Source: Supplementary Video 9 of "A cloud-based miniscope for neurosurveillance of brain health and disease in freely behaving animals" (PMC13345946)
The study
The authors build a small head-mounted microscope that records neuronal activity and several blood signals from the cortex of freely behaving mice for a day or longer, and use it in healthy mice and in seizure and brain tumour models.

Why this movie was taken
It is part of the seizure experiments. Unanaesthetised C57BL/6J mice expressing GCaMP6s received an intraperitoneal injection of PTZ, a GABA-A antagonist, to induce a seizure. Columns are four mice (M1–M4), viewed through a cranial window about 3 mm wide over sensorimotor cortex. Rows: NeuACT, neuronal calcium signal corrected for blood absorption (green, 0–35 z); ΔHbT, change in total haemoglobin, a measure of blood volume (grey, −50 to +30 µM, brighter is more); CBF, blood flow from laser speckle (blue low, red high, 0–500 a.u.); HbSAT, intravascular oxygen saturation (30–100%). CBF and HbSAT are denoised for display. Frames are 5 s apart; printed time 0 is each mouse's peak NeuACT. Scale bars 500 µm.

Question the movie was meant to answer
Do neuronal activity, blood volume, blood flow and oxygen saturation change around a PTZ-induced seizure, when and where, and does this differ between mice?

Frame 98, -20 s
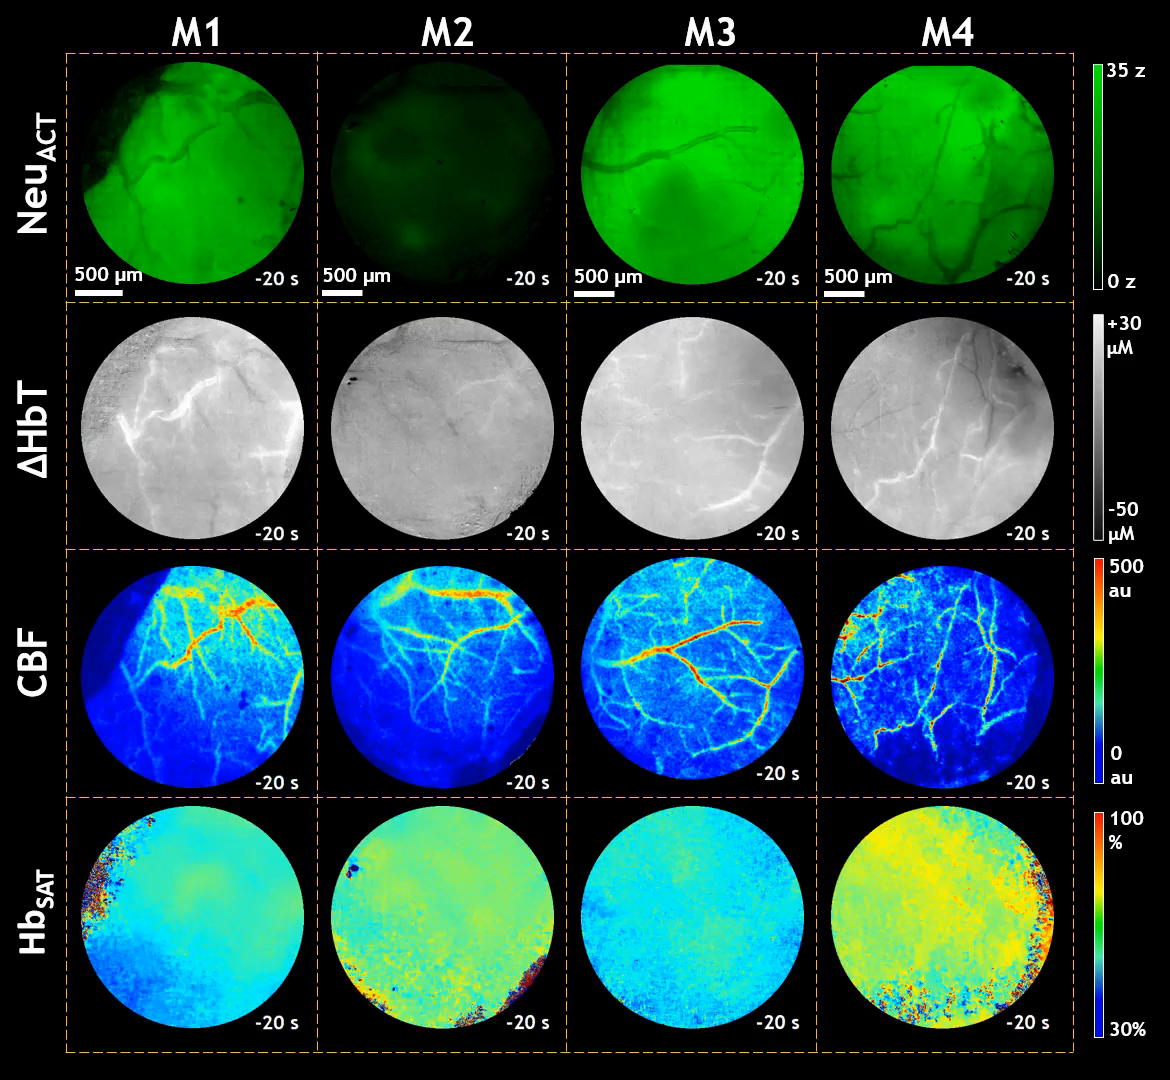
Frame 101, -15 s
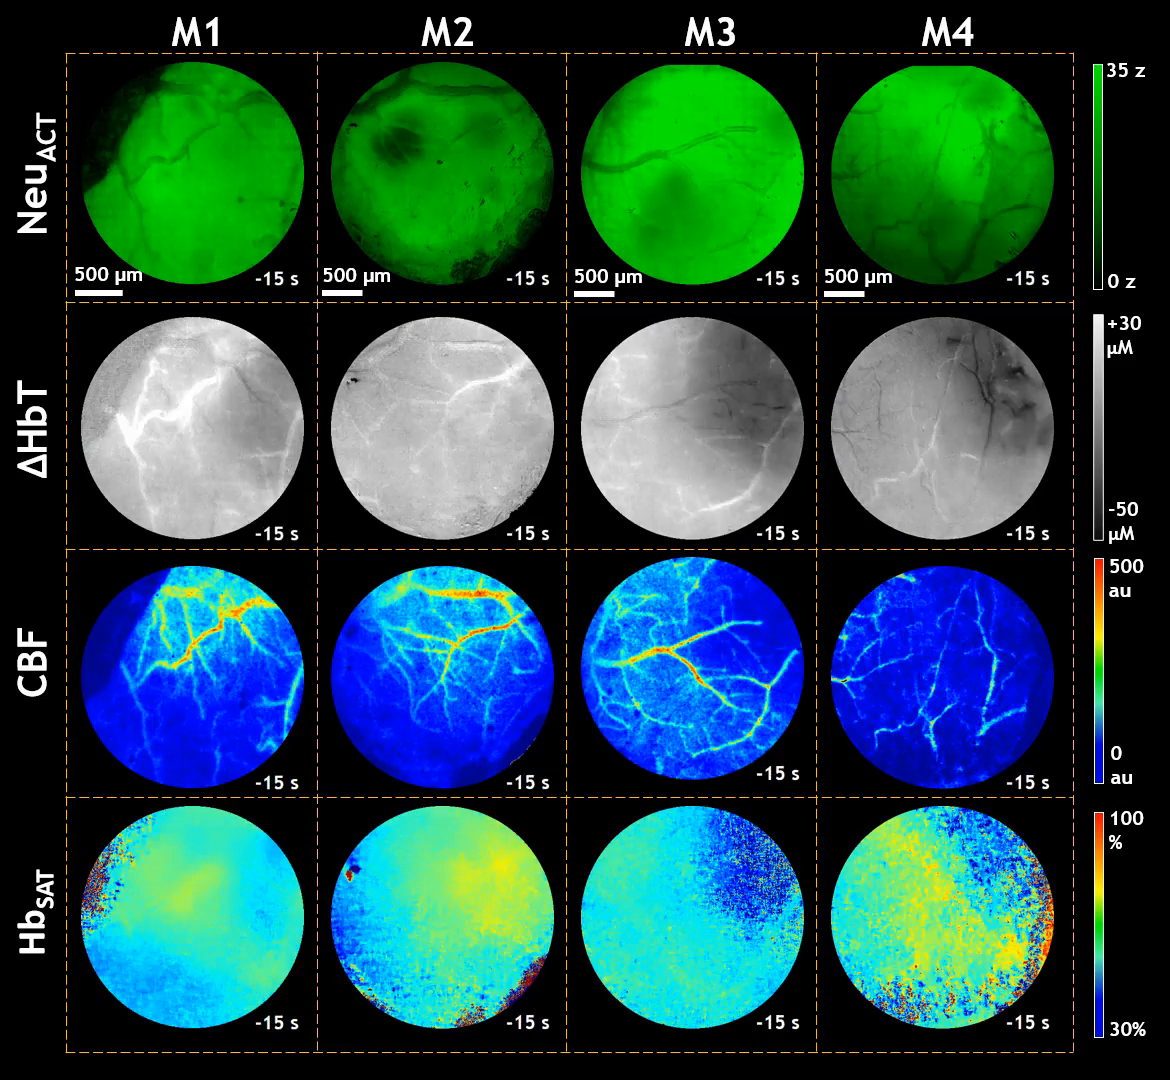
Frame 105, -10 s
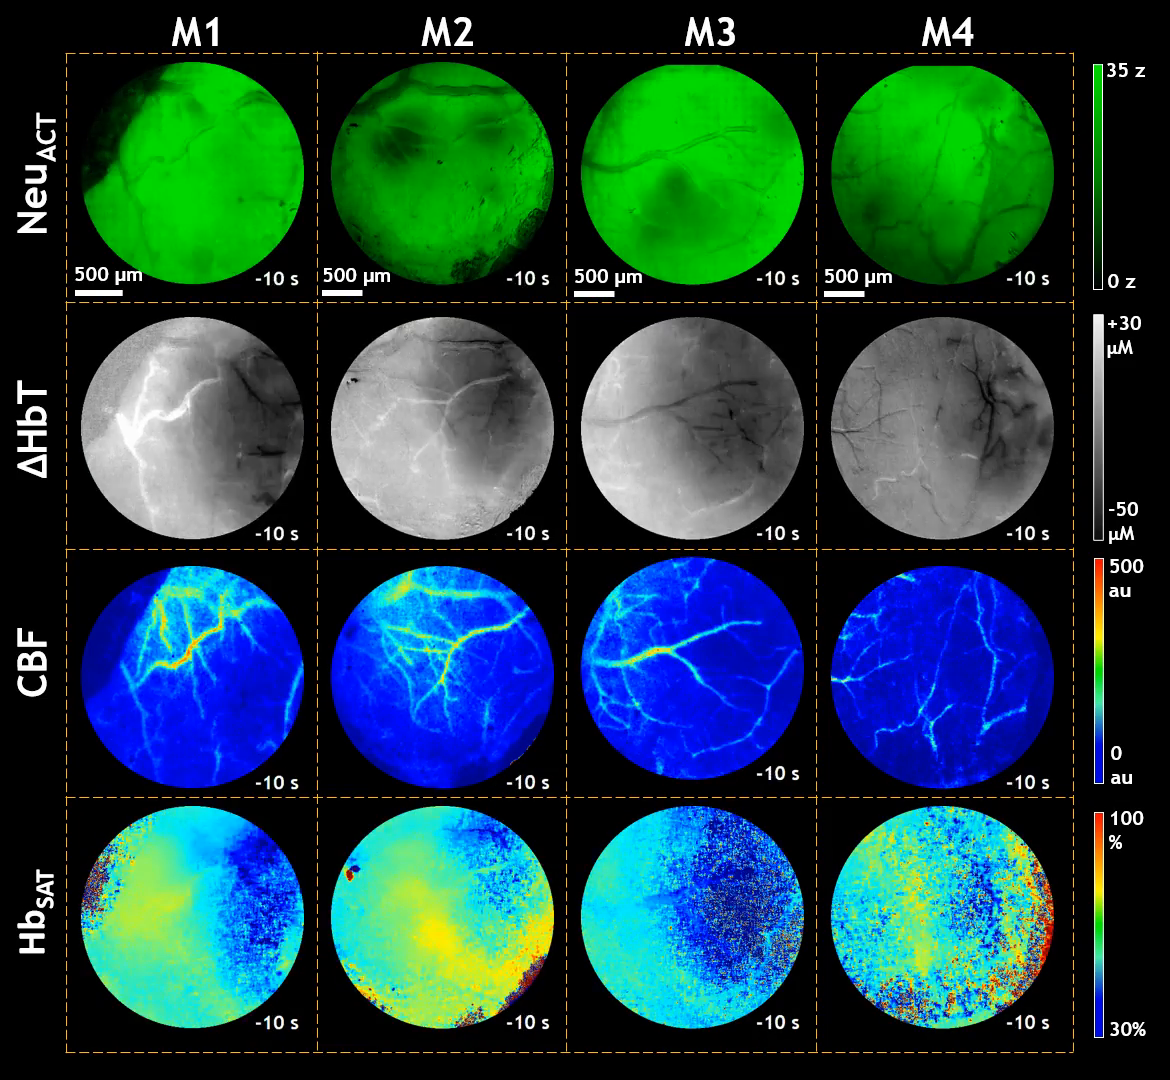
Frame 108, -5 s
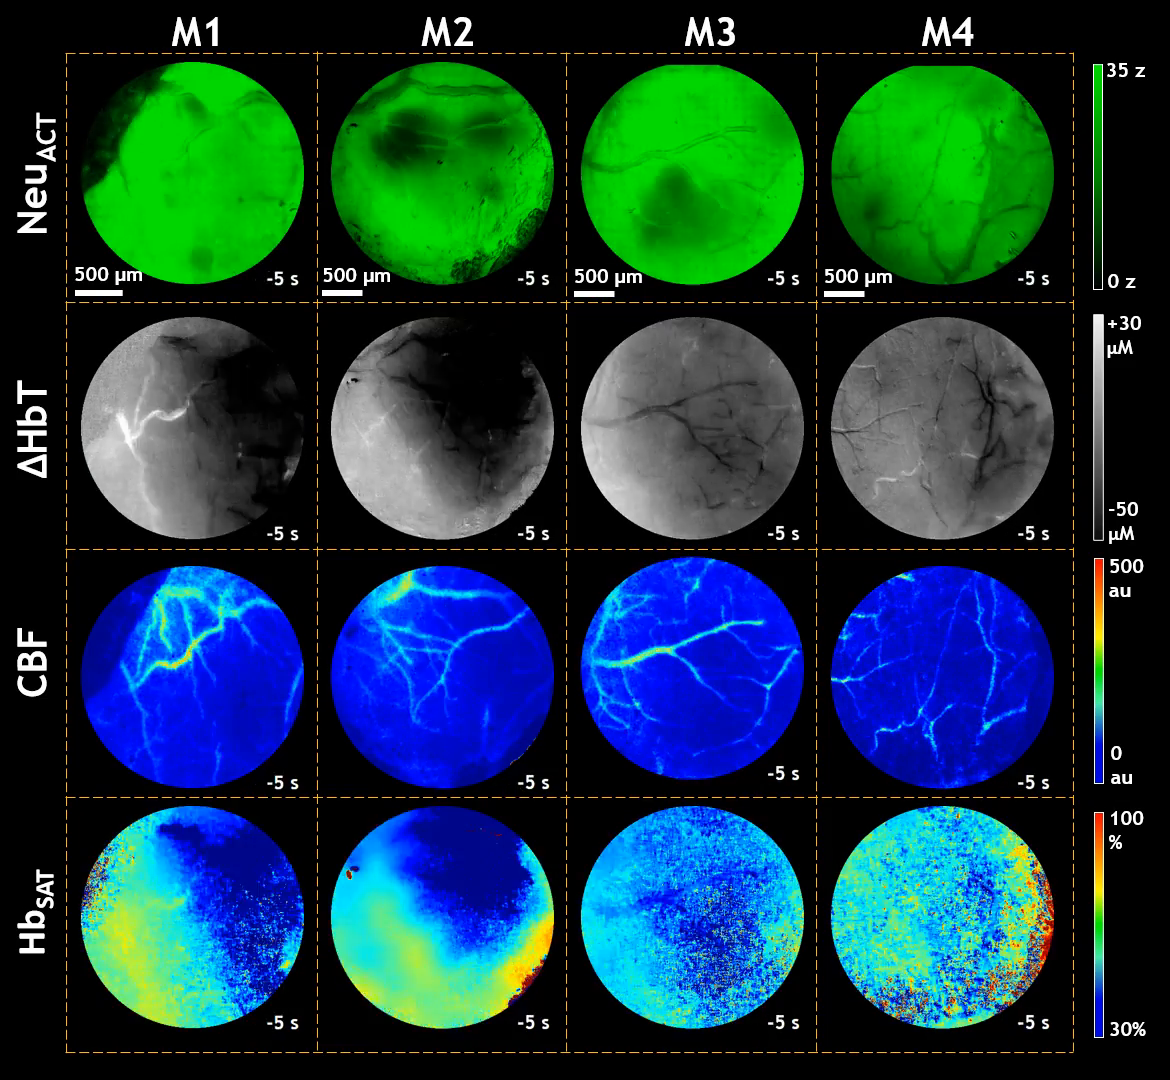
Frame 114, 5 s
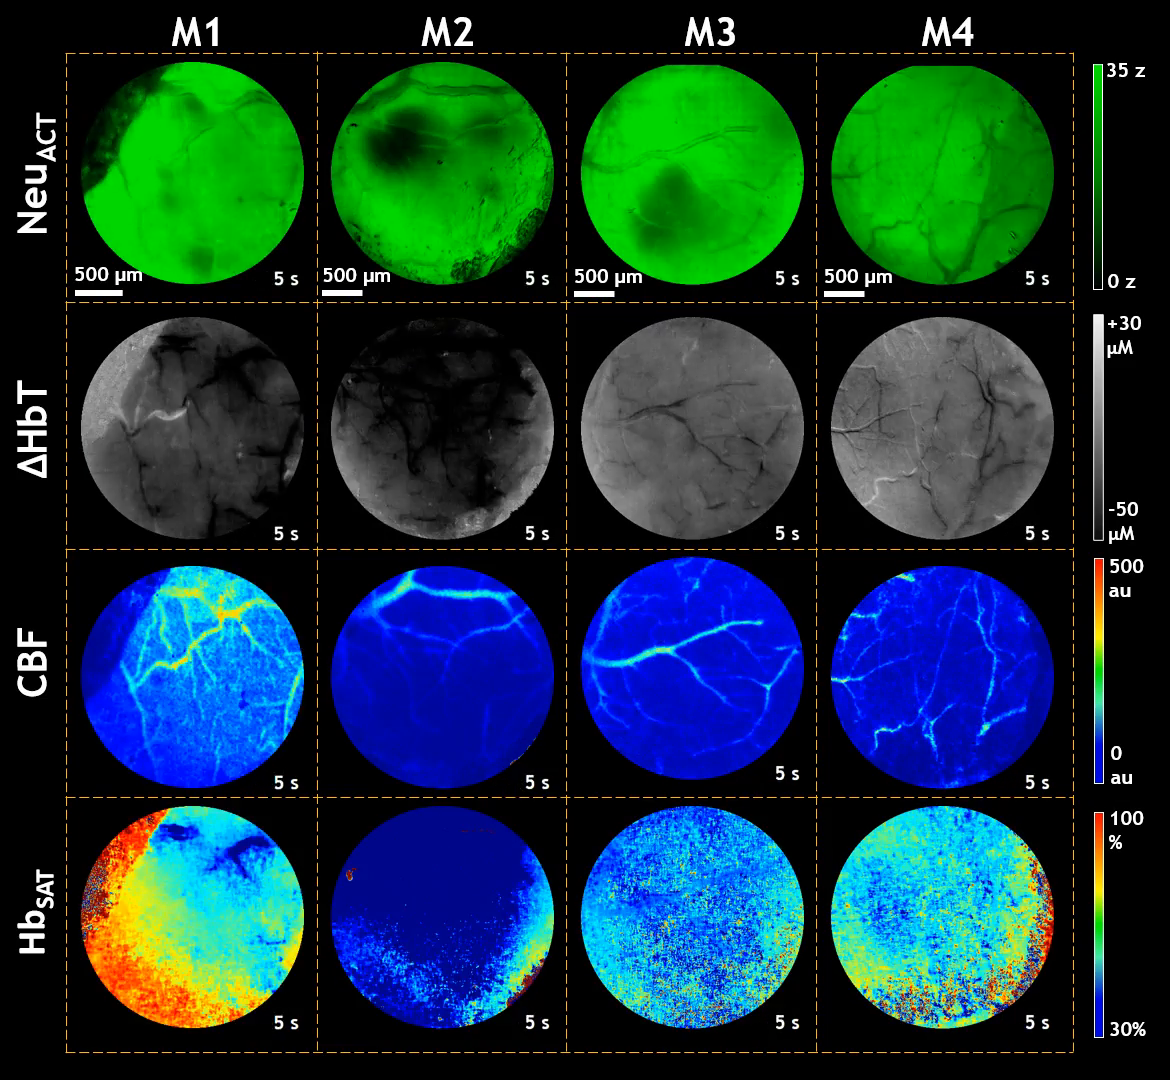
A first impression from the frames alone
One-directional front of blood loss crosses cortex during ongoing seizure discharge. Seen: after neurons light up broadly and almost at once, a dark ΔHbT sector with low HbSAT enters each window from the same side. Where its edge can be followed it moves about 0.4-0.6 mm per 5 s, while NeuACT stays high over most of the same tissue. Known: spreading depolarization travels at a few mm/min and can constrict vessels. Inference: a slow vascular or depolarization wave rides on a fast, near-synchronous seizure and starts at a preferred cortical site. An acute systemic PTZ effect would not obviously give a shared direction. A window-placement, tilt or illumination gradient common to all mice must be excluded.

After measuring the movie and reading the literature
Slow wave crosses cortex during generalized seizures
In all seven recorded seizures (four mice), about 8-16 s after the cortex lights up, a slow front of falling blood volume crosses the imaged patch from the same picture side, probably because the seizure sets off a spreading depolarization, which was not directly recorded.

Untested first: no DC potential, potassium, vessel diameter or fast unclipped calcium exists here, and the picture axes are not given. Mechanism and anatomy are inferred.

Seizure calcium fills the imaged cortex within one or two 5-s samples. About 8-16 s later a slower event arrives. Blood volume, which had risen, collapses along an edge entering from the right or upper right of the picture and crossing in 9-15 s. This happens in 7 of 7 seizures: four PTZ seizures in four mice and three spontaneous seizures in two of them. Plane fits give 8-12 mm/min and R2 of 0.75-0.94; M4 is the weakest. Four of four mice share the picture direction (p = 0.013). Laser flow falls as a front in 5 of 7 events, but not cleanly in M1-PTZ or M4. Pre-seizure blood-volume falls show no such front. The observation is confirmed, somewhat faster than first estimated.

Because spontaneous seizures hours later repeat it, in the same direction within each of two animals, an acute injection effect is unnecessary.

The first reader saw neuronal signal simply staying high. In 3 of 7 events (M4, M2-SP1, M2-SP2), pixels reached late by the front show calcium dipping and rising again; M1-SP1 is weak. Against a common calcium wave, M2's drug seizure has a second rise running the opposite way, M3's is sparse and late, and in M4 blood volume falls about 4 s before calcium rises. Clipping hides the signal in M1, M3 and M1-SP1. Imperfect haemoglobin correction is not excluded, especially in M4, although the dips occur with little blood-volume change.

A spreading depolarization set off by the seizure remains the best explanation, at about 75%. PTZ seizures in awake rats reliably induce it, and a slow terminal calcium wave after PTZ is described in a mouse. Counting against it, four of seven speeds exceed the quoted 3-9 mm/min and the delay is shorter than in rats. A purely vascular front is the main rival.

The source paper displays the moving edge in Fig. 4f,g and Extended Data Figs 7-8, but describes only vasoconstriction and hypoperfusion and averages it away in Extended Data Fig. 9. I found no mention of propagation. This is a new, multi-signal example of a known kind. What is left as new is the shared picture direction in freely moving mice, shown for four animals and without known anatomy.

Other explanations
1. Purely vascular front (constriction or venous emptying without depolarization), about 15%. For: HbT is the only signal with a front in 7 of 7; in M4 HbT leads calcium. Against: coincident dip and rise of calcium in M2-SP1/SP2; NeuACT loss moves too.

2. Haemodynamic cross-talk making the second calcium rise false (NeuACT is FL divided by green reflectance): about 25% for that sub-claim; it would not remove the HbT front. For: NeuACT and HbT increments are anticorrelated at the front in M4 and the spontaneous events, and in M4 at 13 of 14 time points. Against: the dip occurs while HbT hardly changes (median -2 to -10 µM); slopes differ in size between events and reverse sign in M2-SP1/SP2 at 20-30 s; M1 and M2-PTZ have the largest HbT falls yet no clear matching rise.

3. Scattering change from cell swelling posing as HbT loss: could inflate values; would itself point to SD. Not separable here.

4. Illumination, tilt or rig artefact, about 3% for the front itself. Against: moving edge, independent laser CBF in 5 of 7 events, no like front in pre-seizure falls. A common camera mount may set the picture angle.

5. Systemic pressure or apnoea, about 5%: predicts simultaneous change. It may contribute to M4's near-simultaneous CBF fall and M3's late low HbSAT.

6. Ordinary seizure recruitment: seizure calcium fills the window within one or two samples, before the front; rejected.

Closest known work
Nearest opened: PMC13607438. PTZ tonic-clonic seizures in awake rats, DC electrodes: cortical SD in all 8 rats with seizures, 20-40 s after onset, earlier in occipital than frontal cortex. Same trigger; differs in having no imaging or haemodynamics, later onset, and arguing for multifocal near-simultaneous initiation.

PMC10809036 (opened): PTZ, awake mouse, two-photon calcium; fast seizure wave then slow terminal spreading wave, 68 µm/s at 152° in one example. Small field, no haemodynamics, usually after seizure end.

PMC8044138 (opened): seizures trigger SD that stops them; blood-volume imaging of SD origin and spread, mainly focal seizures in anaesthetized mice.

PMC7566700 (opened by keyword): awake mice, seizures then sustained constriction; the keyword search found no propagating wave.

Rosenthal et al. 2025, Nat Commun, on a postictal SD wave after electroconvulsive therapy in mice and humans: seen only as a reference in PMC13607438, not returned by three searches, so unread; by title perhaps closer than any opened.

PMC10445687 (abstract only): seizure-SD complexes in Scn1a-deficient mice.

Left as new relative to the opened papers: blood volume, flow and calcium imaged together in freely moving mice, and the shared picture direction.

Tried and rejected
Gradient or motion artefact (laser CBF moves too in 5 of 7; pre-seizure falls show no like front). NeuACT peak time as a wave marker: poor fit (R2 0.21-0.32) in five of seven events. CBF plane fits in M1-PTZ and M4 failed. Healthy dashboard as negative control: too coarse. Anatomical direction: no orientation mark found. HbSAT edges: too noisy, used only as averages. An earlier draft said M4 calcium leads HbT; the lag sign in a check shows the reverse and this is corrected here.

